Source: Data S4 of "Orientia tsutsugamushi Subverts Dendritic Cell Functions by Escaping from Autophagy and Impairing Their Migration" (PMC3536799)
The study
The authors expose mouse bone-marrow-derived dendritic cells (from Rag2 knock-out mice) to O. tsutsugamushi, the obligate intracellular bacterium that causes scrub typhus, and test what this does to the cells' activation, autophagy and migration.

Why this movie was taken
It is one of five matching movies of a 3D chemotaxis assay (unstimulated, LPS, live bacteria, UV-inactivated bacteria, live bacteria plus LPS). Here the cells were stimulated with UV-inactivated O. tsutsugamushi (about 20 h in the general protocol), then mixed into a collagen gel (1.5 mg/ml) in a channel slide. The chemokine CCL19 (1.2 µg/ml) was cast in collagen on the opposite side. Single grey transmitted-light panel from a confocal microscope; no fluorescent marker is described for this assay. The cell-containing gel appears to be at the bottom, so the CCL19 side is probably the top, but no label confirms this. One frame per 2 min for 4 h (about 120 distinct frames; the file repeats frames). No clock or scale bar.

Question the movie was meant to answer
Do dendritic cells exposed to UV-inactivated bacteria move in a CCL19 gradient and, if so, how fast, how far and in which direction?

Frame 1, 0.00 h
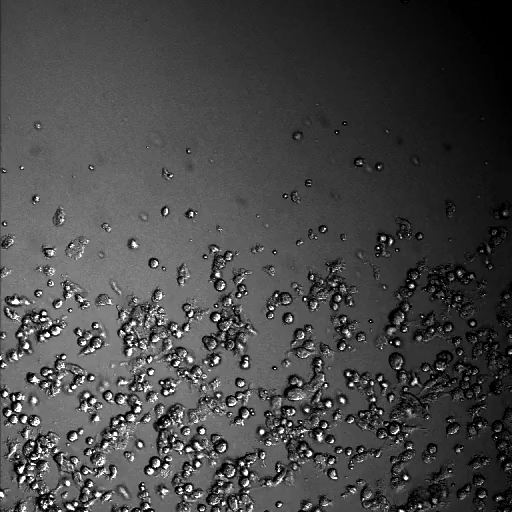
Dendritic cells patrol tissue as sentinels. When they sense microbes, they normally mature, raise the chemokine receptor CCR7 and follow its ligands CCL19 and CCL21 toward lymph nodes. In 3D collagen, work on other dendritic cells shows that they move by amoeboid crawling: actin-driven protrusions extend through pores in the matrix and actomyosin contraction brings the cell body along, with little need for integrin adhesion. Here the bacteria were UV-inactivated, so they can present their surface molecules but should not replicate. The test is whether that contact alone equips the cells to read CCL19, which probably diffuses from the sparsely populated side.

At the start, most cells still sit in the loaded gel, many in clumps, with only scattered cells and small particles ahead of its ragged border. The population is mixed: many cells are round and refractile, which could mean resting, poorly attached or dying, while others are flattened and granular, with ruffled or veil-like edges and short processes typical of dendritic cells. A few near the border are elongated, a shape compatible with crawling. One frame cannot show movement, and the cells already ahead may simply have been placed there during gel casting, so they are not yet evidence of chemotaxis.

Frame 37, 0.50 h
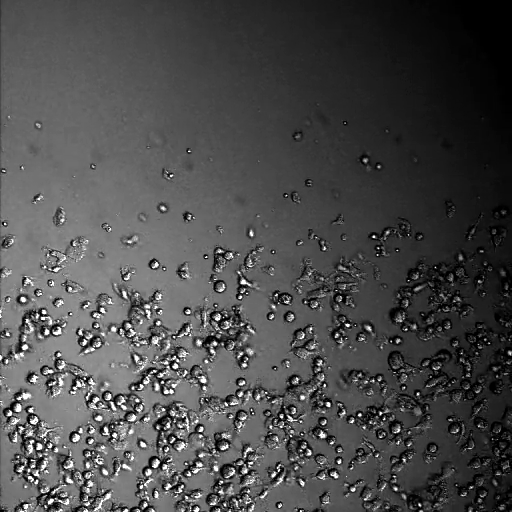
A subset of the dendritic cells is now actively remodelling and crawling, while most of the population stays put. Within the loaded gel, granular cells change outline every few minutes, stretching into spindles or spreading thin, ruffled edges. The large clump near the left-hand border loosens and rearranges, and next to a broad granular cell that holds its place, a compact cell opens into a spread, irregular shape. Such fast remodelling fits actin-driven protrusion and actomyosin contraction, and shows that these cells are alive and mechanically competent after contact with inactivated bacteria.

A few elongated or spread cells now occupy the gaps along the border, including near its right end, yet the front as a whole has barely advanced. Many round cells, and most of the isolated cells ahead, keep their positions, so gel drift does not explain the movement. Motility is therefore present, but directed migration is not yet shown: the cells may be exploring randomly, or the CCL19 gradient may still be forming.

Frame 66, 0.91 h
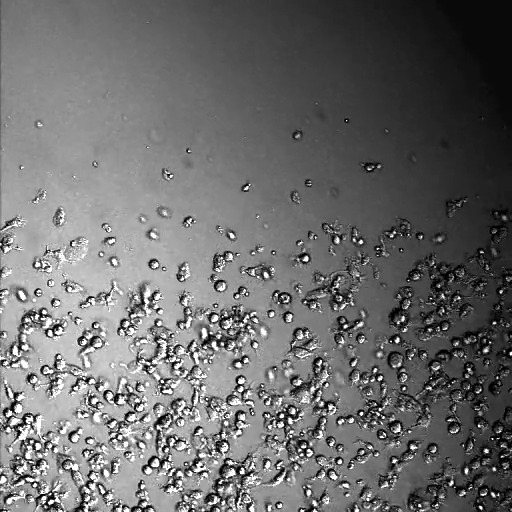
A few dendritic cells now crawl persistently out of the loaded gel toward the presumed CCL19 side, the first sign in this movie of directional movement. Above the left-hand cluster, two cells climb one behind the other along nearly the same path, covering two to three cell diameters in about 25 min and alternating between spindle, branched and compact shapes. Another cell, near the middle, travels farther into the sparse zone. Repeated stretching and rounding during steady travel fits amoeboid crawling, and the shared path could reflect an easier route through the collagen.

The direction fits CCR7 sensing of CCL19, but neither is measured here, and random walkers at a crowded border also tend to spread into empty space. Not all movers agree: one cell ahead of the border slides sideways, and one of the outlying cells joins its neighbour. Most round cells and the broad granular cell stay put, so the response belongs to a minority.

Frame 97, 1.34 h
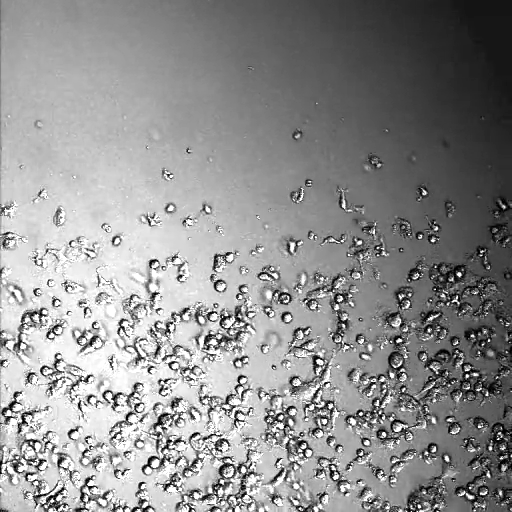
Motility is spreading to more dendritic cells, and as a group they go forward or sideways but almost never back, so the case for guidance strengthens. Near and ahead of the border about a quarter of the cells move appreciably in any 10 min; roughly half of these head for the presumed CCL19 side and half crosswise. Random spreading from a crowded border could do that, but deep in the loaded gel, where crowding is more even, forward moves also outnumber backward ones about four to one.

Right of the middle, a cell leaves the border and stretches into a long, forked shape, perhaps testing several collagen pores at once. Two others ahead of the border travel mainly sideways: one crosses several cell diameters to meet a stationary neighbour, and one drifts in from the right. Guidance is therefore a bias on individual paths that pores and cell contacts still bend.

The two cells that climbed in file turn aside beside the broad granular cell; at least one presses against it and partly covers it, which can explain why its smooth outline becomes ragged. The clump near the left border keeps loosening, and some of its cells blur, so they probably crawl out of the focal plane. The outermost cells largely hold position.

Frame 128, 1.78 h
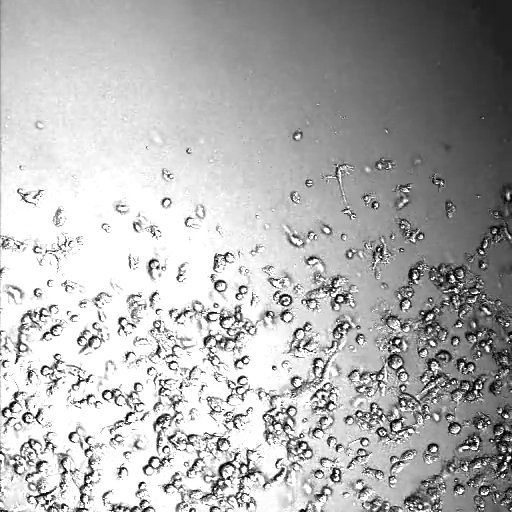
Dendritic cells right of the middle are gaining ground toward the presumed CCL19 side, and the forked cell there shows what can slow them. It straightens into a long spindle, then its front pushes on by about two cell diameters and splays into fine branches, while a thin stalk still reaches back almost to where it began. Protrusion is outrunning rear retraction; probably the trailing end is caught in tight collagen pores or actomyosin contraction there is weak. Another cell could lie against the stalk's base, so how much is one cell is uncertain.

More cells now occupy the sparse zone beside it, so outward spread is stronger, but headings remain mixed: a leading cell on the right slides sideways, as does a spread cell on the far left. The outermost round cells stay still, so this is neither gel flow nor a population-wide response. Saturating brightness on the left hides thin cell edges, so cells fading there need not have died or left.

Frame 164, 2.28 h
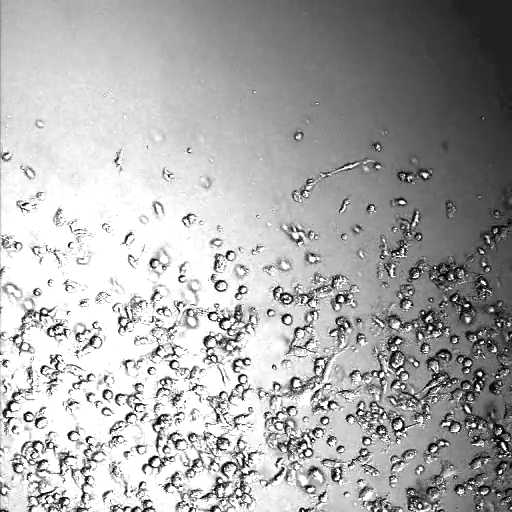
The stretched dendritic cell right of the middle has freed its trailing stalk, but turns across the presumed CCL19 axis instead of pressing on. The stalk disappears within about 5 min, so the rear was delayed rather than permanently trapped. The cell then lengthens sideways and, from about 1.9 h, stays stretched, finally spanning roughly seven cell diameters and reaching two stationary round cells. Two competing fronts, or an end held by the matrix or by cell contact, could explain this; more than one cell may contribute.

This cell is not typical. On the left, a spiky cell climbs four to five diameters toward CCL19 and nears the level of the outermost cells, while others enter from the side. Near the right-hand leaders, a cell moves crosswise and pairs with a neighbour. Across the field, forward moves still outnumber backward ones about four to one, with as many again going sideways, and the same bias holds inside the loaded gel, where spreading into empty space cannot easily produce it. Several cells blur there, consistent with movement in depth. The outermost round cells hold still. Motility is confined to a minority, but that minority is directionally biased, as CCR7 sensing of CCL19 would predict.

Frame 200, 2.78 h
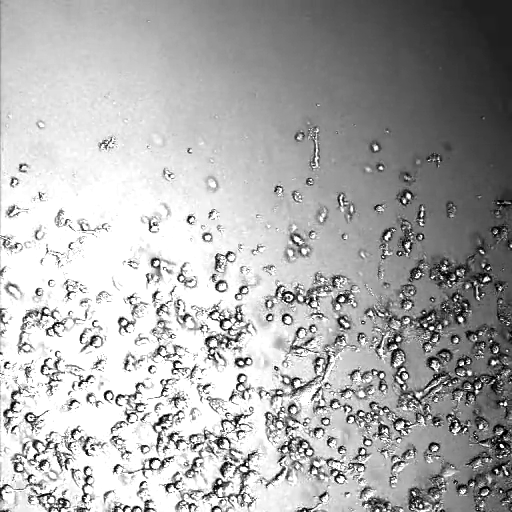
The stretched dendritic cell right of the middle resolves its sideways stall and repolarises toward the presumed CCL19 side. Its left end lets go first, pulling in within about 2 min after 2.31 h; from about 2.4 h the right end follows, and by 2.48 h the cell is a compact body lying toward the left, with the stationary round cells behind in place. It sends out branches both sideways and forward by 2.54 h, keeps the forward one, and by 2.78 h is a narrow spindle three to four cell diameters long, level with the outermost round cells. Release of both ends fits weak attachment and strong contraction; the choice between branches fits competing fronts. CCL19 could have picked the forward front, but an open path through the collagen could too.

Other leaders gain less or lose ground. The spiky cell on the left climbs about one diameter by 2.36 h, then spreads in place. A cell on the right leaves its partner, moves diagonally forward, stalls by about 2.45 h and slips back about a diameter. Two cells that came in at the far left also slide back. Near and ahead of the border, backward moves are now as common as forward ones, so the outward bias has faded there, though forward moves still prevail deeper in the loaded gel.

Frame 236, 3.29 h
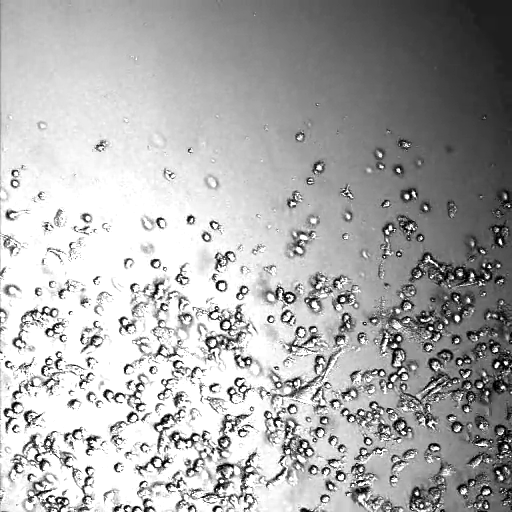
Dendritic cell movement is slowing across the field, and the leading cell right of the middle reverses. It holds its spindle until about 2.9 h, then its front shortens. From about 3.0 h its rear splays thin branches away from the presumed CCL19 side, and by 3.18 h the whole cell has gathered into a compact body near that rear, only about one diameter ahead of where it last rounded up. Probably the front lost its grip while the rear stayed anchored, and polarity briefly flipped; a steep, well-sensed CCL19 gradient should have helped stabilise the front.

On the right, a ruffled outlying cell travels diagonally, about three diameters sideways and two toward CCL19, and reaches the level of the outermost round cells before it stops and compacts by about 3.1 h. It is one of few still travelling: near and ahead of the border, the share of cells moving appreciably in 10 min falls from about a fifth in the preceding half hour to less than a tenth, and movement inside the loaded gel falls too. Several elongated cells near the border give way to round ones, while some long cells in the gel stay stretched. A fall in both regions at once points to lost motility rather than lost direction alone; waning stimulation, poor cell health or a local fault in the well could each cause it.

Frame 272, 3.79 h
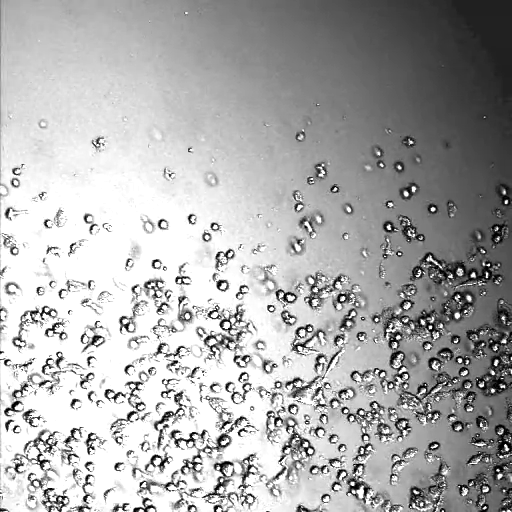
The dendritic cells have nearly stopped crawling; those still active mostly change shape in place. Near the border and inside the loaded gel alike, only about one cell in fifty moves appreciably in 10 min, about a tenth of the level around 1 h near and ahead of the border. Ahead of the border, a small spiky cell right of the middle still slides a little over one diameter, mainly sideways, and rounds up by about 3.8 h. In the small cluster behind it, cells rearrange and one stretches into a short spindle, while the outermost ruffled cells change outline almost in place.

Within the loaded gel, the longest cell narrows along its middle, but its forward tip does not advance and no clear rear retraction follows, so tension is not being turned into travel; saturating brightness hides much of its rear. Elsewhere cells that were spread are now compact.

A weak CCL19 gradient or low CCR7 would remove direction but should leave cells exploring. A stop that affects both regions fits better with general loss of motility: failing cell health, damage from heat or light, or a fading stimulus. Some ruffling continues, so not all cells are dead.

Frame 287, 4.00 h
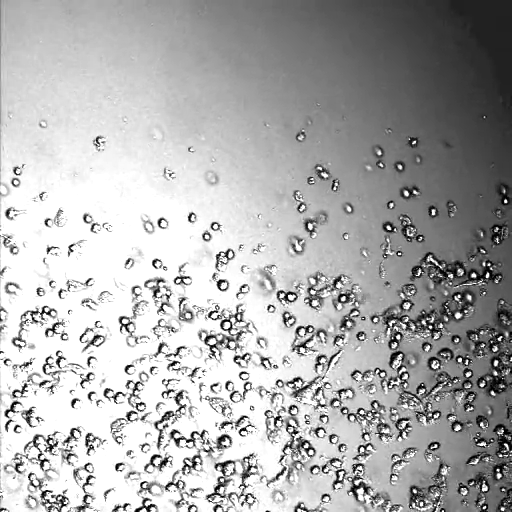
The dendritic cells end the 4 h almost at a standstill, in contrast to the crawling of the first hours. Hardly any cell moves appreciably now, either ahead of the border or inside the loaded gel. What remains is local: the farthest ruffled cells, on the left and right, draw into more compact bodies, the right-hand one shifting less than a diameter sideways. Right of the middle, a small outlying cell elongates and edges slightly forward, while the short spindle below it rounds up. Within the loaded gel, a granular cell broadens in place and the longest cell still spans much the same path.

Shape change without displacement suggests that cortical actomyosin remains active in some cells but that stable fronts are no longer formed. The few cells that moved out have kept their places, so the sparse zone stays more populated on the right than at the start, level with cells that were there from the beginning. Low CCR7 alone would not stop undirected crawling, so declining viability, a lost stimulus or a fault in this well is more likely to explain the arrest; the movie cannot tell these apart.

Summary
Dendritic cells crawl through collagen by pushing actin-driven fronts through its pores and drawing the body along by actomyosin contraction; CCR7 lets mature cells steer toward CCL19. Here, after contact with UV-inactivated bacteria, a minority crawled while most round cells stayed put, which excludes gel flow as the cause.

By 0.50 h some cells were stretching and ruffling at the border. By 0.91 h two climbed along a shared path, and by 1.34 h about a quarter of the cells near and ahead of the border moved appreciably in any 10 min, half of them forward, half sideways and almost none back. One cell right of the middle showed how progress fails: its front outran its rear (1.78 h), it stretched sideways across about seven cell diameters (2.28 h), let go at both ends and repolarised forward (2.78 h), then withdrew to a compact body (3.29 h) with about one diameter gained since it last rounded up.

From about 2.3 h forward and backward moves balanced near and ahead of the border, and after about 2.9 h movement itself collapsed, to about one cell in fifty at 3.3–3.8 h and almost none by 4.00 h.

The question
Yes, but few and briefly. In the loaded gel, where spreading into empty space cannot easily give a direction, forward moves outnumbered backward ones nearly four to one at 0.5–2.5 h. The matched movies show what this means: unstimulated cells moved at least as often but with no clear net direction in that region, while LPS-treated cells moved forward more than five times as often as back and filled the sparse zone to its far edge. This supports the top as the CCL19 side and suggests that inactivated bacteria gave a modest guided response, with about half as many cells moving as after LPS. Movers covered about one cell diameter per 10 min (perhaps 1–1.5 µm/min if a cell is 10–15 µm wide; there is no scale bar), only slightly slower than LPS movers. The best gained five to six diameters in about 40 min, and the front of moving cells only drew level with round cells present from the start. One well per condition was seen, so differences between wells are not excluded, and CCR7 was not measured.

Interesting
1. The most stretched cell kept a trailing stalk, then competing ends, and finally put out branches at its rear as its front withdrew (1.78–3.2 h). This suggests poor coordination between front and rear, perhaps through weak contraction or trapping in pores. Moderate confidence, since several cells may overlap. Test: label membrane, actin and myosin II, and vary collagen density or inhibit ROCK.

2. Crawling cells repeatedly stopped beside or against stationary cells (0.91 h, 1.34 h, 2.28 h). They could be sampling or clearing dying neighbours, or simply meeting obstacles. Low confidence; no engulfment was seen. Test: add a death dye and labelled target cells, and compare contact times with those expected from random paths.

3. Movement stopped almost everywhere after about 3 h. In the unstimulated and LPS movies roughly a sixth of cells were still moving at that stage, so the assay itself does not force a stop. In similar collagen chambers CCL19 gradients settle by two to three hours and then hold (PMC9234131), and a flattened gradient should remove direction, not movement. Lost cell health, a faded stimulus or light damage in this well are likelier. High confidence in the arrest, low in its cause. Test: repeat wells with a viability dye, CCR7 staining and reduced illumination.

